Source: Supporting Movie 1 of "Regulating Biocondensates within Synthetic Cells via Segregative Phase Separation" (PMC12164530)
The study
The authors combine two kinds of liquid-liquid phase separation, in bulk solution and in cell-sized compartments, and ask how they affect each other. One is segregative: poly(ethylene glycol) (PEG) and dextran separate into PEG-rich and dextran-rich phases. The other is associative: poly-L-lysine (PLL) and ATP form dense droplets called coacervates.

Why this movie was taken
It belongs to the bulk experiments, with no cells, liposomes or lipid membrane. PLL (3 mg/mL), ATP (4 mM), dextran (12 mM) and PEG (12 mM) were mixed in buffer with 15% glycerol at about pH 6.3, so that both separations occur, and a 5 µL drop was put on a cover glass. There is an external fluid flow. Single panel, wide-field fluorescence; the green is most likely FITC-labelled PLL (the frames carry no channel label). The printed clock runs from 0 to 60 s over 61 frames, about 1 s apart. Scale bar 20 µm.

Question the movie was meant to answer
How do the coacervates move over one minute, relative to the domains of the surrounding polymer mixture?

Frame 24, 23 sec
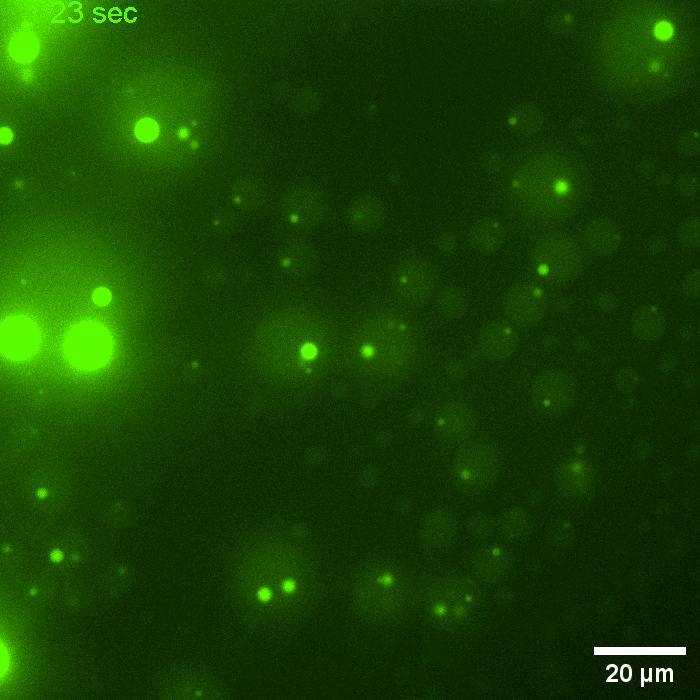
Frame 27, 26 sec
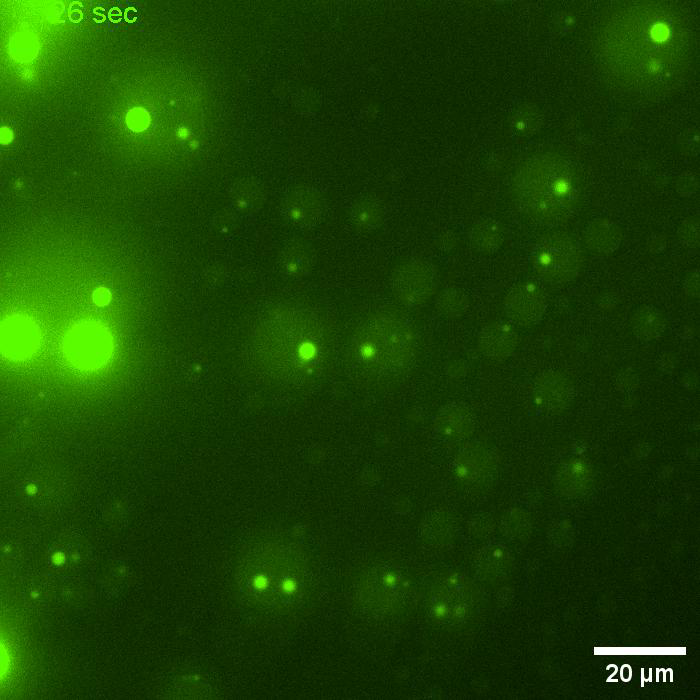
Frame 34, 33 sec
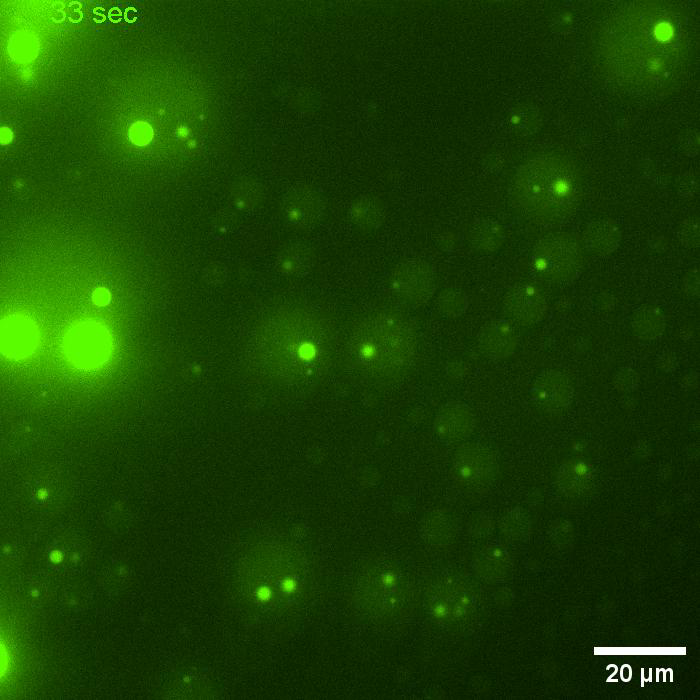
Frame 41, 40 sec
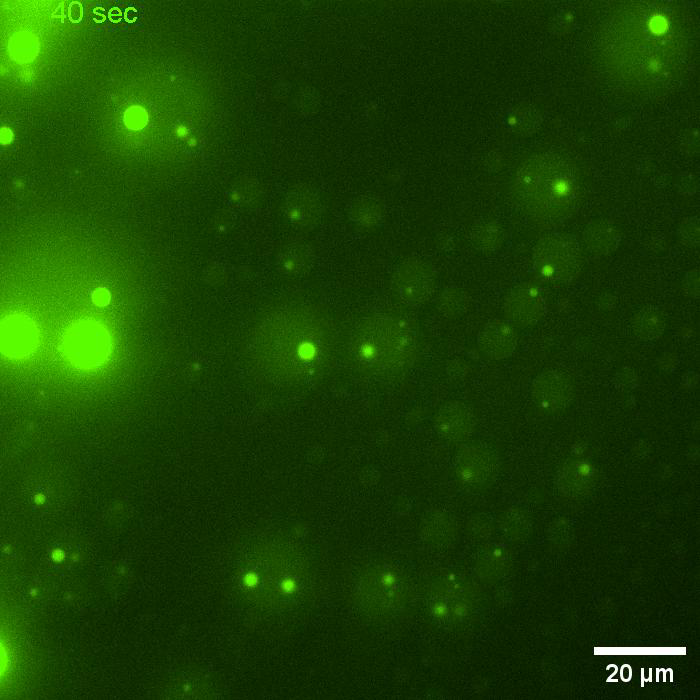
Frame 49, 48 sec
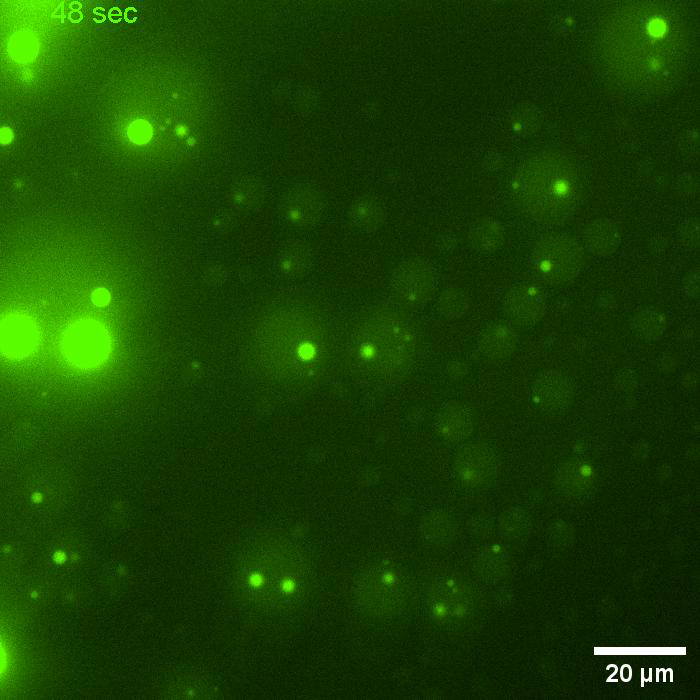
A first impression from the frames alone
A circulating coacervate is arrested when it meets a fixed coacervate, then rounds up and never moves again. Seen: the large coacervate makes two laps of about 8 s, touches a faint body that had been fixed since the start at about 22-23 s, and stays put for the remaining 36 s. The pair looks like a teardrop until about 29 s and is round by 30 s (about 3.9 µm, against at most 3.8 µm before). Its final centre lies shifted slightly toward the former resident, as a volume-weighted merger would give. A second, tinier fixed neighbour just below it remains separate. A faint body still drifts past, so the local flow has not stopped. Established: complex coacervates are liquid and can fuse. Inference: an anchored coacervate can act as a sink that removes droplets from circulation, and rounding over some 7 s is slow, perhaps because of substrate wetting or film drainage. Overlap in depth is not excluded.

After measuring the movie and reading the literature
A circling droplet stops, then later merges
A droplet circling inside a larger polymer domain came to rest beside a small fixed droplet and appeared to merge with it only about seven seconds later, while a second droplet in the same movie stopped with no detectable neighbour, so meeting a fixed droplet is not needed to stop one.

What is missing comes first: no z-stack, no passivated-glass control and no frames faster than 1 s, so contact with the glass and true merger are inferences.

The first reader's event is real. In the central domain a bright coacervate circles about two and a half times, slows over three seconds and from frame 25 does not move by more than 0.6 px per frame. It rests 2.4 µm from a faint coacervate fixed since frame 1. Of 14 bodies moving at the start, only this one and one other stop; four more were fixed throughout.

Two parts of the interpretation change. First, the pair does not round up slowly. The bulge on the resident's side is constant from frame 23 to 30 and gone at frame 31, when the drop steps under 1 px towards the resident and then relaxes. This looks like about seven seconds of waiting and then a fast merger, consistent with the paper's 69 ms fusion. It is one event. The flux test cannot confirm it, because the resident carries about 4% of the light and the scatter is as large. The resident is also blurred, so stacking in depth is not excluded.

Second, a resident is not needed to stop a drop. The other arrested coacervate had no detectable partner: at 59 nearby sites contrast never exceeded 3.8, against 31-35 for the central resident, and the same test recovers an injected copy at 33.9. That covers one of two arrests and does not show that the resident played no part in the central domain. Flow went on, since small bodies keep orbiting in both domains, although a few bodies elsewhere slow down. I infer adhesion to the glass, about 60% likely. I had read the broader blur at arrest as a height change, but the second drop shows nearly the same blur in some moving frames, so this is weak evidence. Twelve of 14 drops did not stick within the minute.

The paper reports ready fusion and confinement under flow. Its Fig. 1g appears to plot the second arrest, my track turned by 180 degrees having the same layout, without comment in the passages read. Adhesion of condensates to glass is known, and polylysine droplets settle and fuse in tens of milliseconds. What remains new is one case of seconds-long projected contact before merger. A free pair also approaches repeatedly before merging, but gaps reopen between them. The liposome movies opened cannot test this.

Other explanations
1. Capture by the anchored resident (the reader's reading), main cause in A, about 0.25. For: final slowing coincides with projected contact; A had passed 18-19 px from the resident on earlier laps without stopping. Against: C (1 of 2 arrests) needs no detectable resident; arrest precedes merger by 6 frames. Contact without merger could still hold a drop, and C shows only that it is not necessary, so this stays open for A.
2. Slow viscous rounding over 7 s: rejected; asymmetry is flat, then gone in one frame. Fig. 1f shows fusion within 69 ms; the upper-right pair becomes one round drop (aspect 1.03) in one frame.
3. Bodies stacked in depth, resident later hidden or moved, about 0.2. For: resident blurred, flux test inconclusive. Against: one-frame loss with a simultaneous step of the drop towards it; the body at frames 33-36 is an orbiter seen before frame 31.
4. Stagnation point or change of local flow, about 0.1. Against: orbiters continue in both domains. For: some other bodies do slow, e.g. (40,495), span 14-16 to 6.7 px, and (545,263), 14.7 to 8.5 px, so the external flow weakens in places, though neither stops.
5. Display or splice artefact: rejected.

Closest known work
NEAREST: PMC12164530, the source (opened): same movie, fast fusion, confinement, and an unremarked arrest in Fig. 1g. Left as new: the A event, with about 7 s of projected contact before merger (1 event).
PMC11145189 (opened in passages): adhesion of condensates to glass is a recognised problem; anchoring arrests them and is linked to less coalescence. Differs: other condensates, no circulating flow, no dextran domain.
PMC11053090 (opened in passages): notes that condensates tend to coalesce and wet most solid surfaces; passivated glass for polylysine/polyaspartate coacervates. Differs: no PEG/dextran domain.
PMC8514506 (opened in passages): polylysine/heparin droplets fall, fuse and settle on a coverslip; fusion about 30 ms at 3 µm radius. No seconds-long contact delay in the passages read.
PMC11788481 (search result only, not opened): simulated barriers to condensate coalescence.

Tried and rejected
Volume gain at merger: expected about 4%, not measurable with saturation and haze. Flux conservation: scatter as large as the resident, inconclusive. Lasting centroid shift: not supported. Threshold area as size: 157-204 px with orbit phase, so it reports focus. Skirt broadening as proof of glass contact: withdrawn as proof, since similar values occur in moving frames of C. Resident ejected as the frame-33-36 body: unlikely. Bottom pair as control: never closer than about 23 px centre to centre, never arrests, so it does not test capture. A check failed on an import. A check's tracks of large saturated upper drops jump and its 'faint in C' track switched to the large drop; neither was used.

